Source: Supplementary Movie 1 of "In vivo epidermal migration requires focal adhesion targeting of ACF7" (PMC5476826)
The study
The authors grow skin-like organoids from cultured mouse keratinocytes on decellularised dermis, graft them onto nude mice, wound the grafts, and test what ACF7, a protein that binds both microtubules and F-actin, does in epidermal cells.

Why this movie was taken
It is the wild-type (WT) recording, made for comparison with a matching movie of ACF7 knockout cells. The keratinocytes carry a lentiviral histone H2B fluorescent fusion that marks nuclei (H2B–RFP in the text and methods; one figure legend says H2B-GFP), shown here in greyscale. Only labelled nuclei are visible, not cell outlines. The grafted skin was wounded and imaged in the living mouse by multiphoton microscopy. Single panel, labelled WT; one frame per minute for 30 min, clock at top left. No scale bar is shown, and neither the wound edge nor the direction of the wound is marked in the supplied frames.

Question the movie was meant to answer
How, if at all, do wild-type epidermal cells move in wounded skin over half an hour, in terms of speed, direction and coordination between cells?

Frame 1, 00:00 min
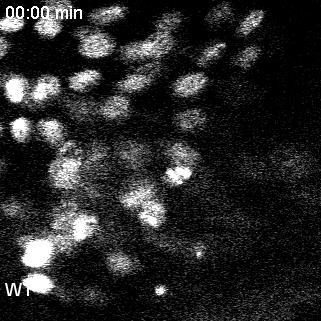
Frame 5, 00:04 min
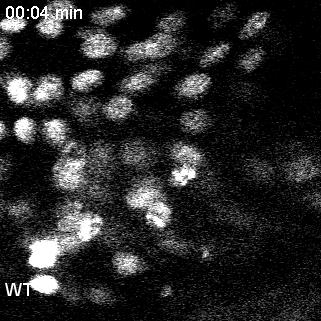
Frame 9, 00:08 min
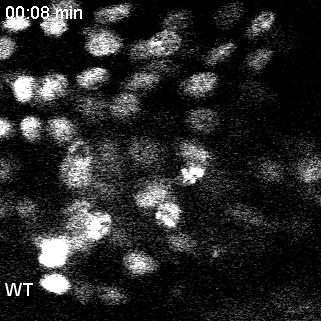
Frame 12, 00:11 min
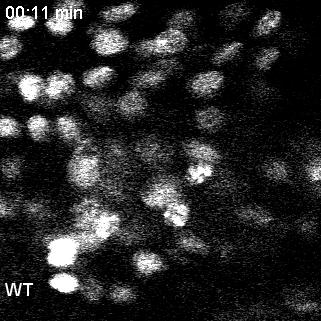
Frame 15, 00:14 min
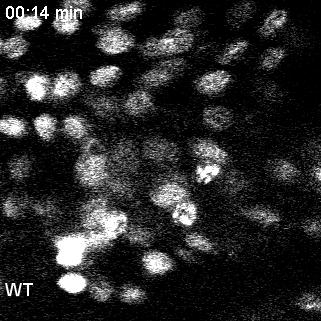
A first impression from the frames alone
The sheet ramps up, holds a near-constant speed, then stops sharply: a poor match to passive relaxation. Seen: the brightest nucleus and its neighbours start slowly, move by nearly equal steps each minute until about 00:15, lose most of their speed within one to two minutes, and then stay near rest for over ten minutes without rebounding. Known: a viscoelastic tissue settling after a single disturbance is normally fastest at the start and slows gradually. Inference: this curve is nearly the opposite, so the 'settling graft' reading in my notes is weaker than I wrote. A sustained drive that switched off fits better. It could come from outside (body posture, anaesthesia-related muscle tone, stage or objective creep, dressing slip) or from inside (a contractile or traction episode shared through junctions, ended by a tether going taut). The shared stop still does not show crawling.

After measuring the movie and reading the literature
Whole wounded skin patch slides, then brakes together
In the normal-skin movie the tracked nuclei slide the same way with gathering speed for about 12 minutes, and 17 of the 18 that could be followed across the stop brake between minutes 14.6 and 15.7, which looks more like a skin patch being shifted and sheared than like cells crawling one by one, although the movie has no fixed landmark that could prove it.

The cause of this motion cannot be tested here: the movie shows no dermis, skin surface or stage reference. What can be measured is how the nuclei move.

The first reader saw nuclei that do not settle like relaxing tissue but move steadily and then stop together. Most of this holds. The field moves right at about 1 px/min, reaches 2.8 px/min at minutes 11-12, still moves 2.3 px/min at minutes 14-15, then 1.0 and 0.5 px/min in the next two steps. It does not rebound. Of 18 nuclei tracked strictly across the stop, 17 break at 14.6-15.7 min and one at 16.4; 17 of 18 lose more than half their speed. None of nine tracked throughout is fastest at the start. Exponential settling fits badly (rms 2.7 px); a ramp with a break and a relaxing tail fits best (0.23 px).

Three details need correcting. The speed nearly triples rather than staying constant. The stop is braking followed by slow creep. And the sheet shears: nuclei near the bottom travel about 50 px and those near the top about 20 px, with a shear whose interval excludes zero in both track sets. Stage drift alone would not do that.

My inference, at about 70%, is that the graft or animal was shifted and sheared and carried the cells. One smooth field explains 99.6% of displacement in nine strict tracks and 97% in 25 loose ones, focus changes over the same period, and estimated peak speed near 1 um/min is far above the 0.05 um/min reported for drift-corrected keratinocytes near a scratch wound. Against this, two non-nuclear-looking specks move with the sheet but lag it by 3-5 px at 10 min before fading; stop times show a weak sub-minute trend with position; loose tracks leave residuals of about 4 px. A coupled active advance remains possible.

The pattern repeats in none of three other in vivo movies. KO is still, the ACF7 rescue slides ever faster, and the Y259F movie moves for about 7 min and rests. One movie per genotype cannot separate genotype from mounting.

The paper reports uniform polarised migration and pooled speeds, with nothing against time, and its Methods describe no drift correction. That uncorrected drift can imitate directed migration is already in print (PMC4334969). The lesson is a caution for this movie: net nuclear displacement mostly measures a motion shared by the tracked nuclei, and should not be read as crawling without a reference.

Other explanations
1) Active collective advance of a coupled sheet that stops together, about 20%. For: lower rows move more, ACF7 pattern across movies, specks lag, weak position trend in stop times. Against: near-simultaneous braking, high estimated speed, small individual component. Not excluded.
2) Pure stage or objective creep, about 6%. Against: shear interval excludes zero in both track sets.
3) Settling after mounting as sole cause, about 2%. Against: slow start; exponential AICc 65 versus -79. The tail after the break may be relaxation.
4) Splice, changed interval or raster distortion, about 2%. Against: regular clock, no duplicates, speed tapers over several minutes. A changed interval cannot be fully excluded without metadata.

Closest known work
Nearest: PMC4334969 (opened, passages): says uncorrected global drift in live tissue can make one wrongly conclude directed migration, and uses passive autofluorescent particles as reference; same pitfall, T cells in lymph node. PMC7723264 (opened, passages): intravital mouse scratch wounds, XYZ drift-corrected; median 0.05 um/min near the edge, high spread; slower and heterogeneous, no common stop in passages read. PMC3543396 (opened, passages): motion from muscular and vascular tone in two-photon imaging, affine correction; other organs. PMC7880242 (opened, passages): tracking in wounded skin, displacement toward the wound. PMC5476826 (opened): source. Left as new: only the time course and shear in this one movie. Park et al. 2017, cited in PMC7723264, was not found or opened.

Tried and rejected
Exponential settling (poor fit); near-constant speed (nearly triples); rigid translation or rotation alone (worse leave-one-out error); frame duplication (none). A travelling wave of stopping is not established but no longer dismissed: weak sub-minute trend in 18 nuclei, less in 9 (r 0.29 with x, 0.44 with y, the y sign opposite). Specks could not test the stop. Windowed residuals too noisy for individual crawling or genotype comparison. In the 10-min strict set one of 21 tracked objects is speck B itself, so its affine prediction is not fully independent; the loose set gives the same 25 px.

